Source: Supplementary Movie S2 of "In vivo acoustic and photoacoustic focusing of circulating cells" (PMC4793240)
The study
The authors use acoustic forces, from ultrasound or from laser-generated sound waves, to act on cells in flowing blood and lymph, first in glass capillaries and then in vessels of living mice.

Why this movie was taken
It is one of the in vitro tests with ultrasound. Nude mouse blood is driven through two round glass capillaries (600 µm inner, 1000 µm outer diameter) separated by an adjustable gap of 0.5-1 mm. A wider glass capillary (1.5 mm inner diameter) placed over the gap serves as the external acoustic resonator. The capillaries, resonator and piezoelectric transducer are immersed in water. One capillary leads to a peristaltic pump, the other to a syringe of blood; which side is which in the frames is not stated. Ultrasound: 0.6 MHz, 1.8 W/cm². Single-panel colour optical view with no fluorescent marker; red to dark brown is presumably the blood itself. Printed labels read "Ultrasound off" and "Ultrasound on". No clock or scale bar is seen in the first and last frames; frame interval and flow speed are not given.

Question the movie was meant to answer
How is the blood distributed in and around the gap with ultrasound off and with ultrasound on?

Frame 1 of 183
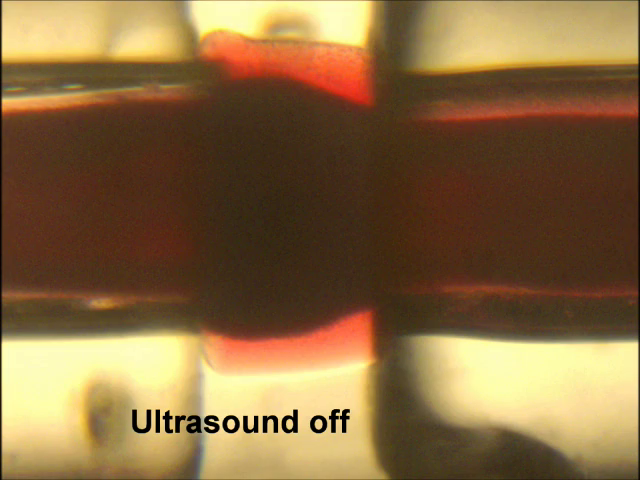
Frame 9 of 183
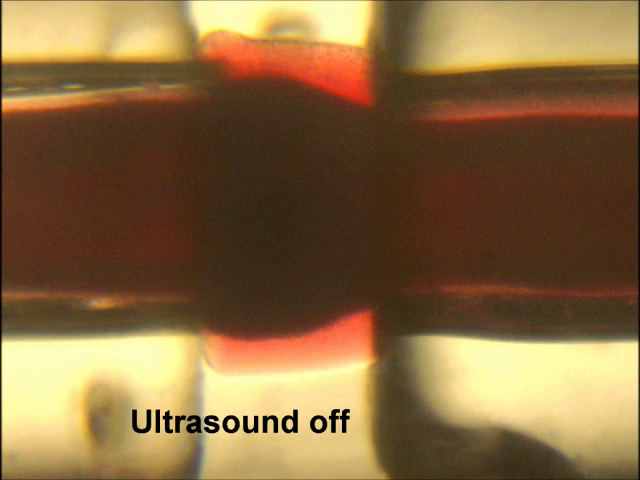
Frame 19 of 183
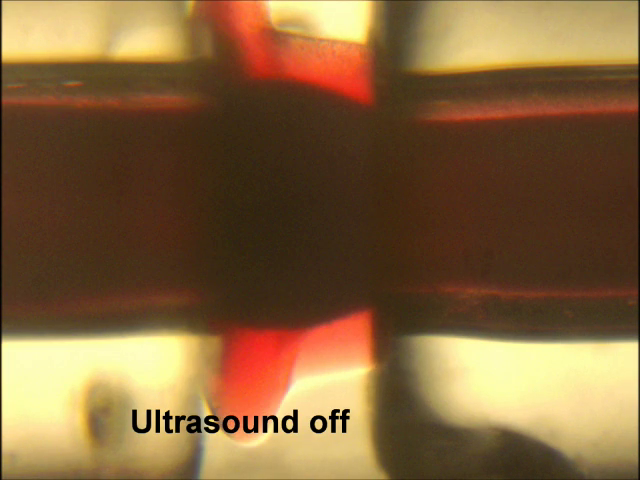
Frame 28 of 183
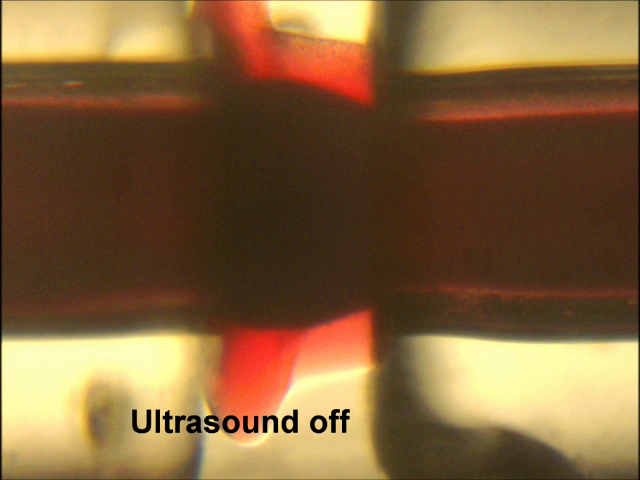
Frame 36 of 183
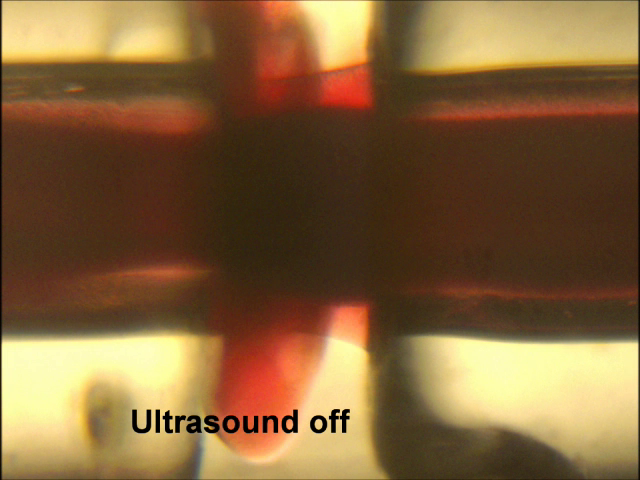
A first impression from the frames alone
The sound-on clip appears to contain far fewer red cells, not just redistributed ones. Seen: with sound off the cells make both lumens opaque almost wall to wall. With sound on (73-183), even the supply capillary upstream of the gap holds only strands or a column about a third to half the lumen wide. These are red-brown and partly translucent, especially at 106-120. Established: haemoglobin absorbance rises with cells in the light path, so gathering the same cells into a narrower rod should make it at least as opaque. Inference: the haematocrit in view probably fell, through dilution, settling in the line, exhausted supply or faster sheath uptake, so much of the off/on contrast may be a change in blood content. Opaque images saturate, so the deficit cannot be measured exactly. Dilution could also have helped the sound to work.

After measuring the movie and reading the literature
Sound-on clip shows less blood, not just gathered
In one movie meant to show sound waves squeezing blood into a stream across a gap, every sound-on picture also holds visibly less blood per length of supply tube than any sound-off picture, and since the two clips are separate recordings the contrast cannot be credited to sound alone; why there is less blood is untested.

Not measurable here: haematocrit, cell speed, and a sound switch in one view. Everything below concerns one movie, with one off and one on recording.

Sound is said to carry blood across a gap between capillaries by drawing red cells into a stream. The first reader asked whether the on clip simply contains fewer cells. Per length of supply tube, it does. Flow is right to left, by Fig 2d and a notch moving left at frames 73-78, so the right capillary is the supply. The film is really 6 distinct off and 17 distinct on scenes. In red light, the least saturated channel, 17 of 17 on scenes hold less than every off scene, at all 36 combinations of window, floor, blank and gamma. Ratios are about 0.45-0.67 at 73-105, 0.34-0.37 at 106-121 and 0.46-0.50 at 122-139. The downstream tube holds 0.09-0.26.

Against: 25 levels of added veil lift the fullest scenes to 0.90, although glass walls brightened only 5-7 levels, and green fails that test. 'Far fewer' overstates 83-105, where the lower column is nearly as dark as off blood.

The cause is untested. Cells gathered on the axis can move up to twice the mean speed, which could account for most supply ratios at unchanged flux; only 106-121 falls somewhat below half. But content climbs as a fuller column arrives and is lower after the 105/106 jump, all labelled on, which suggests uneven supply (inference). The off blood may itself have been diluted.

Hydraulics also look different. Off blood widens across the gap in 6 of 6 scenes. On streams are thinner in the downstream than the supply tube in 15 of 15 scenes at 73-139, with clear flanks, as if bath fluid were drawn in; yet inside the gap only 12 of 16 readable scenes narrow, and red clouds persist outside the stream. Inflow was not seen directly. The clips were not shot in one position: the capillaries shifted about 9-10 px relative to each other. Movie S1, one fixed view, shows centre darkening without loss of total extinction.

The paper claims the same flow settings and no substantial loss, and pictures the contrast in Fig 2d, without haematocrit or cell balance in the passages read. Elsewhere, focusing in a 700-µm capillary was quick at haematocrit up to 9% and failed within 22 s at 22.5%; whole blood has been focused in a chip.

Verdict: deficit confirmed, fall in haematocrit slightly below even odds, mechanism open. This is a confounded demonstration, not disproof of acoustic focusing. Toggle sound in one view at fixed flow, with haematocrit and speed sampled on both sides.

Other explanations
1. Axial speed-up at unchanged cell flux. Cells on a tube axis can move up to twice the mean (established Poiseuille physics), so content per length could halve. For: most supply ratios are 0.45-0.7, inside that range; 0.34-0.37 at 106-121 is only a little below. Against: content varies while sound is on; some strands look wall-side, though depth is unseen. Untested (no speed). About 30% as the whole upstream cause, and compatible with real focusing.

2. Pure redistribution with the deficit created by glare, saturation or gamma. For: green fails the veil test. Against: 17 of 17 in red at all 36 supply settings, including linearised values, and below 1 with 25 levels of veil. About 7%.

3. Lysis in the water bath: less scattering lowers apparent OD. For: clear bright-red plumes in both clips. Against: supply strands look granular and sharp-edged. About 5% as main cause; untested.

4. Faster sheath uptake alone. Could explain downstream thinning, but fluid entering at the gap should not thin the supply side unless flow had reversed earlier. Contributor only.

5. Acoustic trapping of cells upstream and out of view. No accumulation in frame; untestable, a few per cent.

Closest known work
Nearest: PMC7463700 (opened). Diluted human blood in a 700-µm square capillary at 1.153 MHz focused within about 10-12 s at haematocrit up to 9%, but not within 22 s at 22.5% (at least 3 min). Same: ultrasound gathers red cells in a similar bore and lean blood makes it easier. Differs: closed tube, controlled haematocrit, no gap or bath.

PMC12224171 (passages read): whole blood, haematocrit 12-63%, focused in a chip; the red-cell/plasma boundary varies linearly with haematocrit. It supports reading a narrower band as fewer cells, and shows focusing does not itself prove dilution.

PMC4793240 (source, opened): shows the off/on contrast, not the deficit.

Left as new: only the measured content mismatch between the two clips of this one demonstration. The dependence on haematocrit is known. PMC12824985, PMC11021555 and PMC6002537 were search hits, not opened. No critique of this movie was found in 8 searches.

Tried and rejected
Green and blue OD as the main measure: rejected; green fails a 20-level veil.

183 independent frames: rejected; 23 distinct scenes.

Choice of window, blank, floor or display gamma as the cause: tested, 17 of 17 on scenes stay below off in red. Glare: does not remove the red deficit, but could shrink it to 0.90 at 87-105.

Narrowing across the gap as uniform evidence for sheath uptake: came out mixed, 12 of 16, so the mechanism was downgraded.

Movie S1 as control: whole-lumen apparent OD rose slightly with sound on (+0.002 to +0.010), centre +0.025 to +0.054, edges -0.005 to -0.018. It is dilute and scattering-dominated, hence only qualitative.

Reuse of a movie frame in Supplementary Fig 7b: no match seen by eye; no claim.

Axial speed-up: not rejected, the main rival.

